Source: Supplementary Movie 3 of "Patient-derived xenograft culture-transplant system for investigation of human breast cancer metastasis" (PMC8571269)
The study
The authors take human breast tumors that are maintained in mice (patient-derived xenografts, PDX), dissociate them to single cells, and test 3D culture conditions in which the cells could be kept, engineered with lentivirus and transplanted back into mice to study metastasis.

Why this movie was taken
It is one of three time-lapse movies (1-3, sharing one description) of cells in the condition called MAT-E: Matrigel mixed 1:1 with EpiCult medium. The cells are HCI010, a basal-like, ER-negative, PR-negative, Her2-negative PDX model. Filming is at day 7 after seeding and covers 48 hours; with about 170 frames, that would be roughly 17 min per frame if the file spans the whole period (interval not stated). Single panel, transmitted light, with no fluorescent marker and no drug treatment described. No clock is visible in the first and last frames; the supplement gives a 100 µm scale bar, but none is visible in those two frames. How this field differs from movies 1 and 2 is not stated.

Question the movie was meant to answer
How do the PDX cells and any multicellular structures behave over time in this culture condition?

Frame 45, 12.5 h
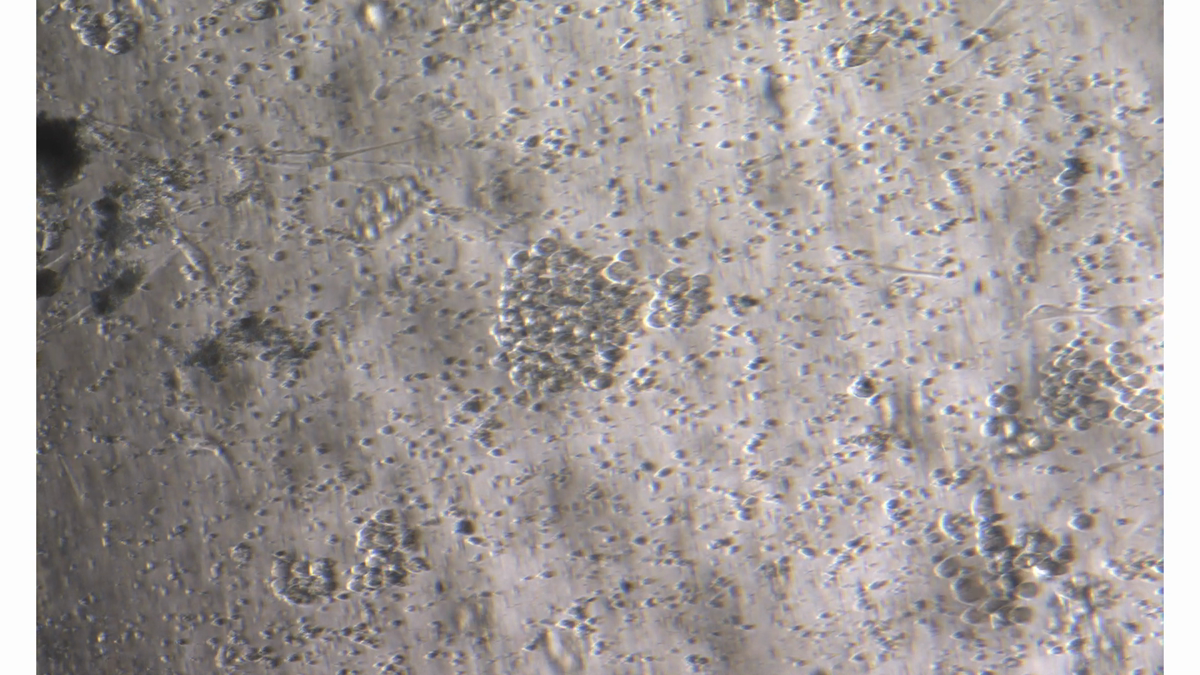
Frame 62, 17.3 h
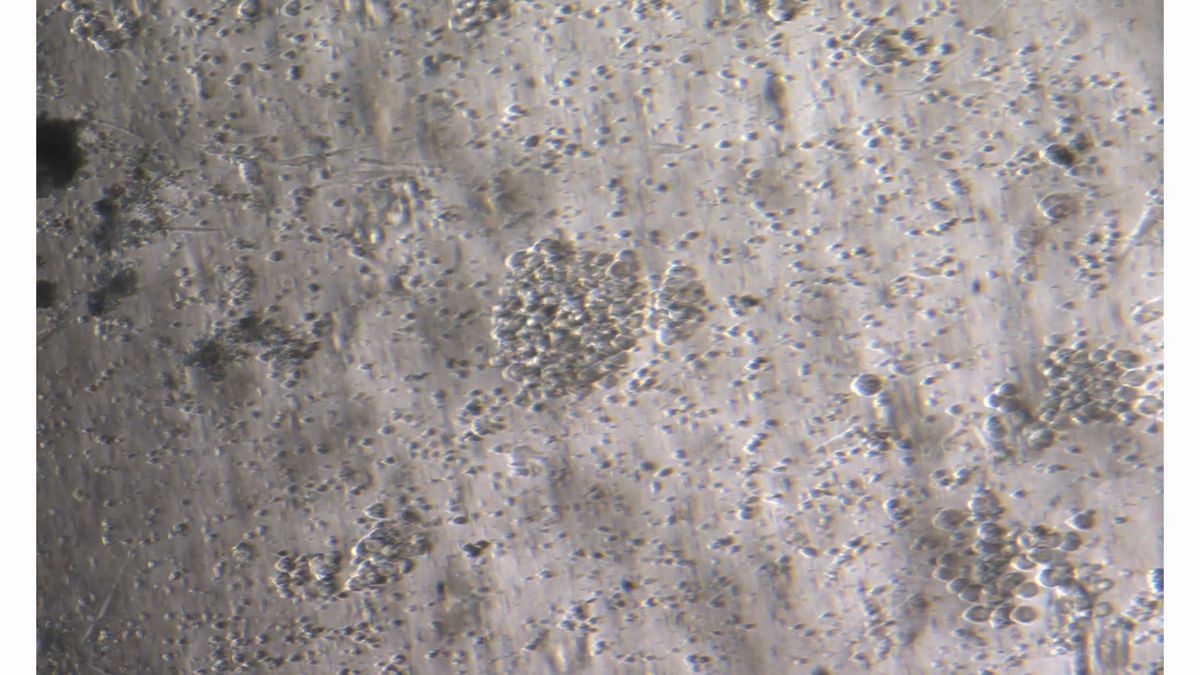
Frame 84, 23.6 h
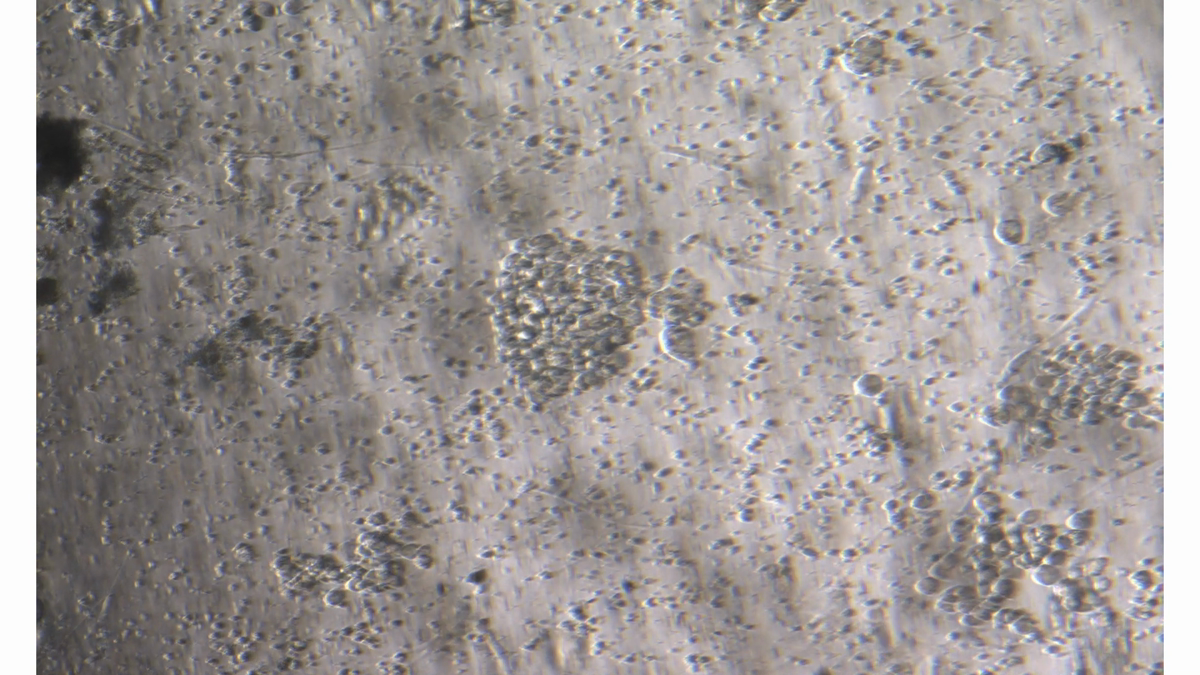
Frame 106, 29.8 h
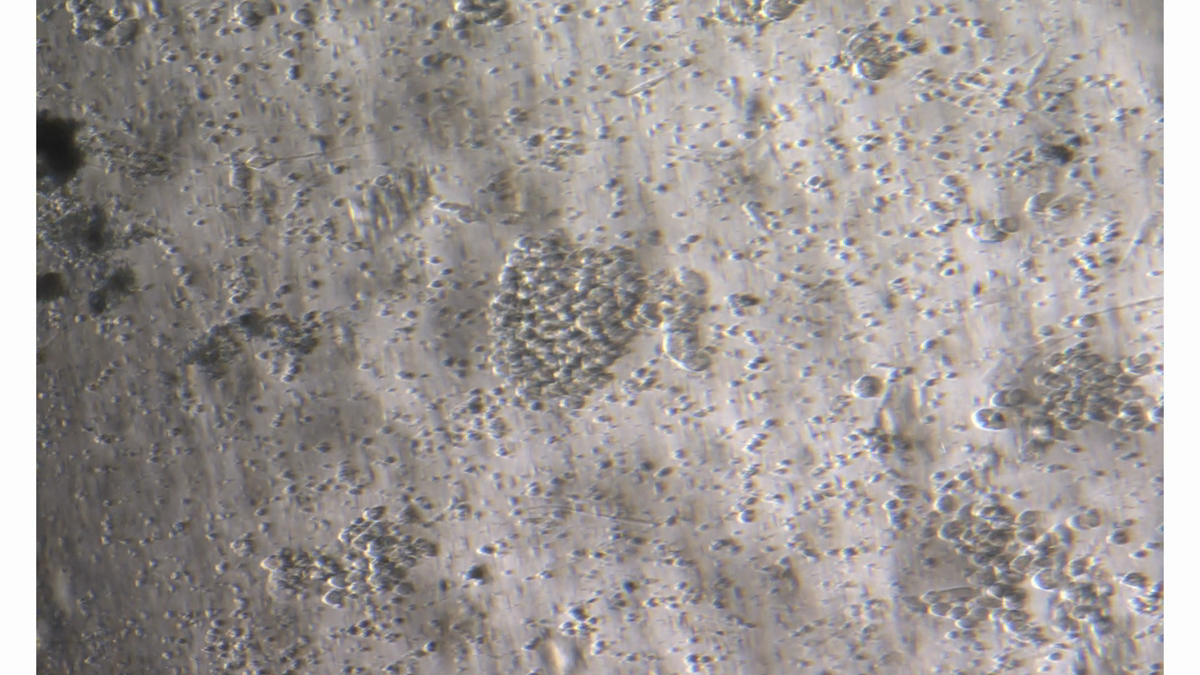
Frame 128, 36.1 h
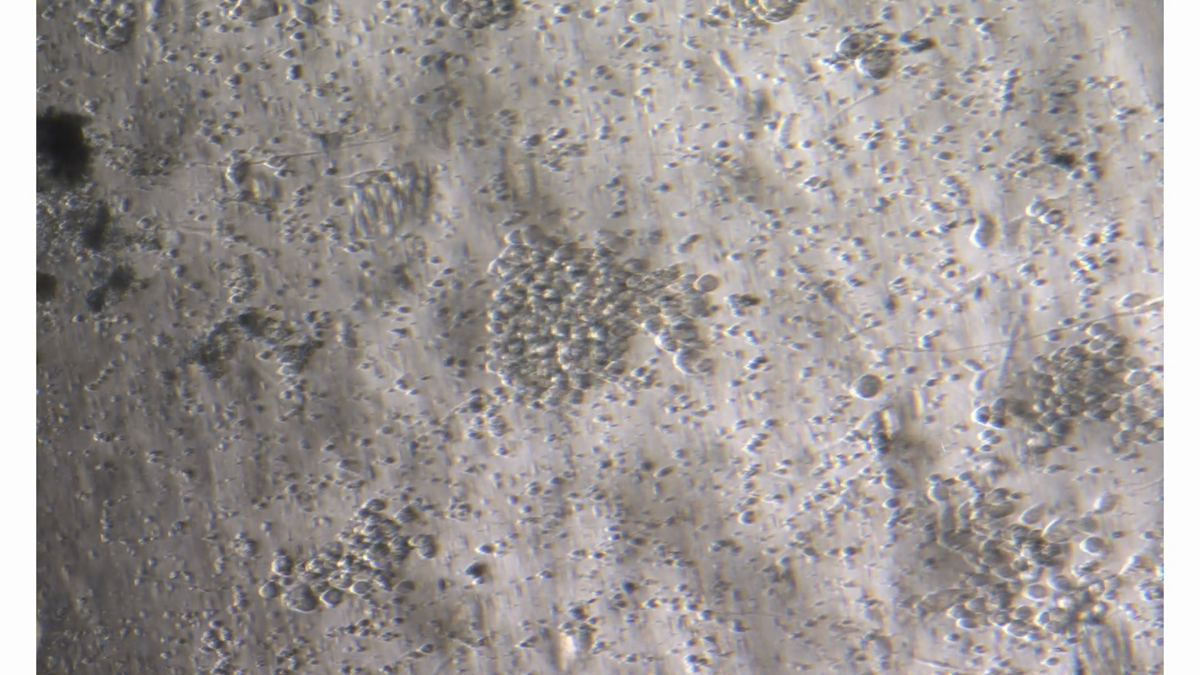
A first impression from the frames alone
One gap between two clusters seems to be used repeatedly as a migration track. Seen: a faint thin strand spans from the upper-left group toward the top of the central cluster at about 6.8-12.2 h. A spindle cell then crosses the same gap at about 25-33.5 h, and from about 38 h rounded bodies and a thin arm lie at the cluster end of it. Known: cells in gels can leave proteolysed channels, aligned fibres or retraction material that guide later cells. Inference: the first strand may mark or create a path reused later, so clusters would be linked by persistent routes and not by random encounters. The strand is near the limit of visibility and its depth is unknown.

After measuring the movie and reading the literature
Moving cells tend to retrace shared routes
In 3 of 3 movies of patient-derived breast tumour cultures in gel, objects moving between clusters overlapped routes used hours earlier or later about 1.65 to 1.83 times as often as nearby shifted paths did, but the one gap first pointed out shows only one certain crossing and the cause is untested.

Several tests this claim needs are missing: whether a lane is used by different cells or one returning cell, whether the effect survives without tracks beside clusters, and whether crossings lie at the same depth. The first two were not run; the third cannot be run on these movies.

Dissociated patient-derived breast tumour cells, a week into Matrigel culture, form clusters with thin cells moving between them. The first reader proposed that one gap, between the central cluster and a blurred group at upper left, is a reused track. Of its three events, one is a certain crossing (a spindle cell, frames 94-118), one is probable (a faint strand, frames 24-46), and the late bodies do not cross. The strand shifts along the gap as a passing cell would. At mid-gap it and the later cell lie about 14-22 px apart, another cell crosses higher, and the tracker found nothing there. The gap is not shown to be a track.

The wider idea fares better. In 3 of 3 movies, 436 tracks in all, paths overlap other tracks separated by at least 2.8 h 1.83, 1.74 and 1.65 times as much as shifted copies do (Movies 3, 1, 2). The excess persists at 7 h. Most path length, 65-80%, is still unshared. Artificial cells on random paths gave 1.17 (z 2.0) in Movie 3 and 0.78 in Movie 1; Movie 2 was not controlled. An earlier, stricter tracker gave only weak excess in Movies 3 and 2, and rotating paths in place lowers the ratio to 1.5-1.7. One busy lane in Movie 1 shows four separate occupancies.

The overlap is seen; its cause is not. Trails or remodelled matrix, shared geometry and returning cells all remain. No standing fibre or groove was found, and debris in lanes was sparser in Movies 1 and 2 but not in Movie 3. The movers are unlabelled, in cultures 98.8% human.

The paper cites the movies for sphere growth only; Fig. 1 and Supplementary Fig. 1 show stills. Trail following is known in MCF10CA breast cancer cells (PMC9091308) and footprints in epithelial cells (PMC8257581). What is left as new is a count of route overlap between clusters in one PDX model: a new case of a known kind, without a mechanism.

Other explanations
1. Shared geometry as the main cause (about 35%): clusters are common start and end points, and cells use the same open spaces. For: lanes join clusters. Against: excess over 24-60 px shifts, though such shifts break cluster-to-cluster alignment, so this rival is not excluded. The needed test, leaving out cluster-adjacent tracks, was not run.
2. The same cell going back and forth (about 18% as the main cause). For: out-and-back kymograph traces in Movie 3 (R1 frames 128-150; R2). Against: four separated occupancies of one Movie 1 lane, but cells are unlabelled and could be the same one.
3. Uneven detection (about 7% as the main cause). For: synthetic ratio 1.17, z 2.0 in Movie 3; no synthetic control in Movie 2. Against: 0.78 in Movie 1; flat threshold agrees with adaptive.
4. Claimed gap only: two coincidental crossings of a short gap (about 65%). For: lines 14-22 px apart, another cell crossing higher at frame 66. Against: both pass between the same two groups in the same direction.
5. Identity rather than cause: rare mouse stromal cells could be the movers. HCI010 MAT-E cultures were 98.8% human, but the movers are not typed; untested.

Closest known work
Nearest, opened in passages: PMC9091308. MCF10CA breast cancer cells leave hyaluronan-coated, vesicle-rich trails and later cells follow them; hyaluronidase lowers motion coordination by 28%; similar trails are reported in 3D. Same: breast cancer cells using earlier routes. Differs: cell line, labelled trails, a perturbation. Left as new: a count of route overlap hours apart between clusters of a breast PDX culture in Matrigel, without a mechanism.

PMC8257581, opened in passages: MDCK and Caco2 cells leave long-lived footprints that draw cells back and change how a second batch moves. Differs: patterned 1D/2D surfaces, no gel or clusters.

PMC10980809 (abstract only): microinterfaces in hydrogels guide 3D migration; engineered material.

PMC7600195 (abstract only): fibroblast-guided cancer cell migration in a designed 3D model.

No paper found on route reuse between PDX clusters in Matrigel; the search covers titles and abstracts of open papers only.

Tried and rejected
The first tracker was strict (12, 38 and 52 tracks; shift-null z 1.9, 3.7, 1.8), so thresholds were lowered after seeing this result; that choice was made with the outcome known. An automatic traversal counter scored 0 in the corridor, R1, R2, V and C and 3 in lane E; random segments scored mostly 0 (394, 389 and 370 of 400). It missed crossings visible by eye and was discarded. Early/late occupancy overlap at zero shift was 1.44, 1.48 and 1.12 in Movies 3, 1 and 2, falling to 1.05-1.09 at 80 px; weak in Movie 2 and inflated by lingering cells. Debris clearing was inconsistent. One run gave no output.

